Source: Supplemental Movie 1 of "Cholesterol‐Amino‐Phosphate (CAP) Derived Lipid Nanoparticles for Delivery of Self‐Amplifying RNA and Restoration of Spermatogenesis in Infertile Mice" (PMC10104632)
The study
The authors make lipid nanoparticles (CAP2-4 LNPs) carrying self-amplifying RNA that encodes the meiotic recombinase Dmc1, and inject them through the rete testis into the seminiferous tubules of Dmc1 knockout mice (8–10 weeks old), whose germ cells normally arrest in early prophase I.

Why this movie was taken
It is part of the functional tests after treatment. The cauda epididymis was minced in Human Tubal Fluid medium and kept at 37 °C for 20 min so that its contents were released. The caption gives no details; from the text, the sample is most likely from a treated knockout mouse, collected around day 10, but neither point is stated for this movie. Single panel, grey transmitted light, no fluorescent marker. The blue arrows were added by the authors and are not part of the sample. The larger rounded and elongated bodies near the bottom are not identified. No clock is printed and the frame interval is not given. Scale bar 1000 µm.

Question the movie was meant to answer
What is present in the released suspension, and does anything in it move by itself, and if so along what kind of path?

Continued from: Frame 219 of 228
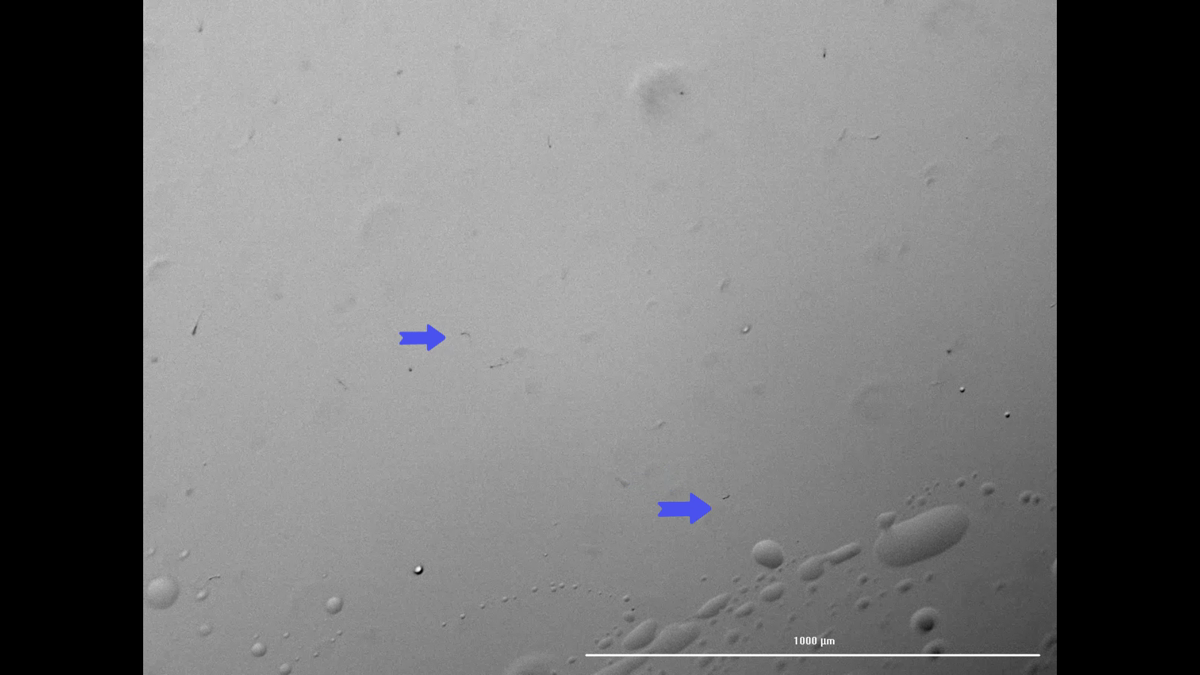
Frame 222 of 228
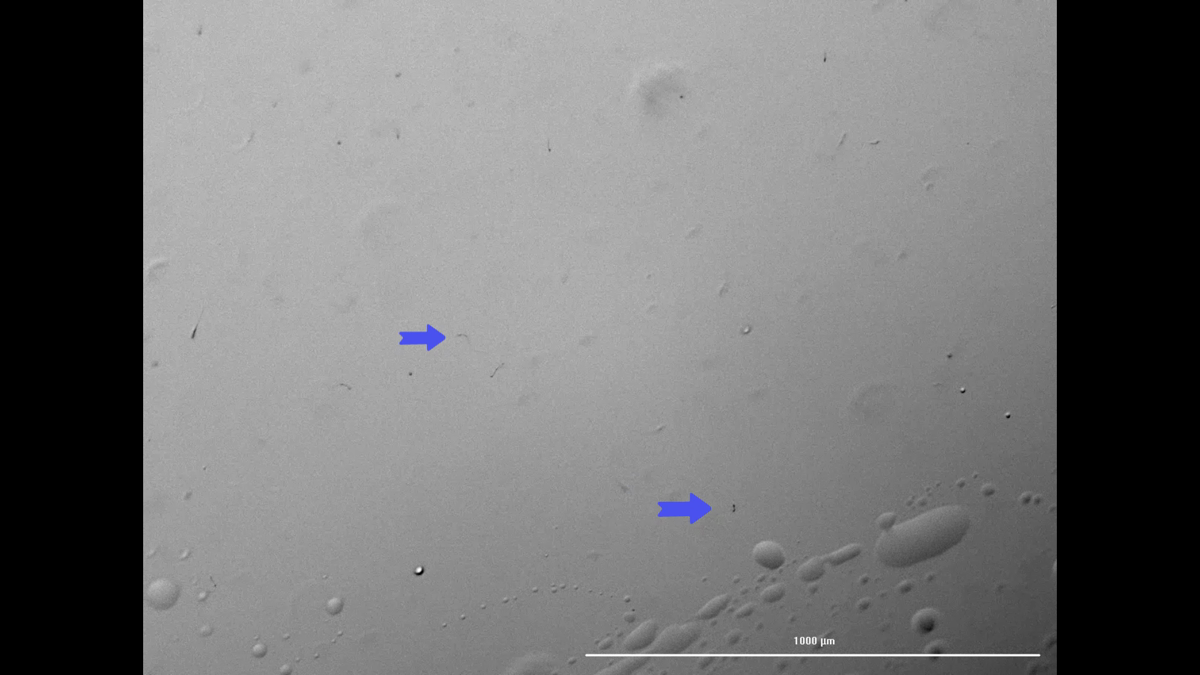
The second sperm-like cell keeps swimming toward the droplets, even though the current is now weak. In the single fresh view here, free bodies drift only about 5–9 µm against the fixed droplets, all in much the same direction. The cell travels about 25–30 µm and gains some 20–25 µm on that material, closing on the nearest droplet along its recent heading. Its slender, crosswise body becomes short and upright with two dense spots, so it has turned sharply or flexed while advancing, probably through flagellar bending with some rolling.

The first arrowed cell shifts only about 10 µm sideways relative to the drift, too little to count as progress, but its tail opens from a hook into an arch. Its neighbour and another filament near it also change their bends while mostly drifting. The left-edge sperm stays straight in the same fluid, so flow alone does not reshape every cell; active beating in the others is plausible, though one view cannot exclude rolling.

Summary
Cauda sperm are stored nearly quiescent; dilution activates dynein motors in the flagellum, and ATP-driven bending propels the cell. The released fluid holds sparse sperm-like cells, several with a dense head and thin tail, among compact particles and droplets. Early on, strong flow carries most free material together (frames 9–31) and hides swimming. As it weakens (frames 38–66), the first arrowed cell is seen moving against its neighbours, denser end leading, and it passes a drifting cell near frame 148. Its pace changes little: about 10 µm on nearby material per fresh view, adding up to roughly 300 µm on that neighbour over the movie, even when later flow sweeps both along.

The second arrowed cell emerges from beside the droplets (frames 68–97), swims away from them until about frame 148, slows, curves round near frames 163–193, then approaches them again to frame 222. It covers about 440 µm, roughly twice the first cell's distance per view, and currents of 40–75 µm barely displace it. An unarrowed body at upper right also leaves a drifting partner (frames 31–97) and is probably a third motile cell. The left-edge sperm only drifts. Repeated images separate sparse fresh views, so neither beat frequency nor true speed can be measured.

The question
The movie answers partly. The suspension contains sperm-like cells with heads and tails (left-edge cell, frames 31, 129 and 222), plus unidentified particles and probable oil or fat droplets or bubbles. At least two cells very probably move by themselves, and a third probably does. The first takes a slow, gently veering path away from the droplets (frames 38–178). The second goes out, makes a smooth U-turn and comes back (frames 75–148, then 163–222), although its tail is poorly resolved and its identity near frames 170–193 is less certain. Both depart from local drift while droplets stay fixed. The movie does not establish genotype, treatment, sperm count or fertilising ability, so Dmc1 rescue needs evidence from elsewhere.

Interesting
1. Motility is uneven. The left-edge sperm keeps a straight tail and drifts while others bend or swim. It could be dead, immature or poorly energised; incomplete rescue is only a guess. Confidence is high for the difference, low for the cause. Viability dye, ATP assays and computer-assisted tracking against wild type would test it.

2. The second cell makes a smooth U-turn that hardly responds to changes in the current. It probably swims in slow fluid close to the glass, steered by asymmetric flagellar bending; hyperactivation is possible but unproven, and rheotaxis is unlikely to explain the turn. Confidence is moderate for the turn, low for the mechanism. High-speed imaging at known depth in still fluid, with and without CatSper inhibition, would help.

3. If the sample really is from day 10, tailed cells have reached the cauda sooner than expected for rescued prophase spermatocytes. Another group rescuing a different meiotic-arrest mutant with mRNA first found sperm three weeks after treatment. They argue that motile epididymal sperm within 10 days is not physiologically possible, since spermiogenesis takes about two weeks and epididymal maturation about one (PMC12557808). Later sampling, accelerated transit or non-knockout origin could explain the discrepancy. Confidence is low because the timing is not stated for this movie. Genotyping single sperm, untreated knockout controls and dated EdU labelling would test it.

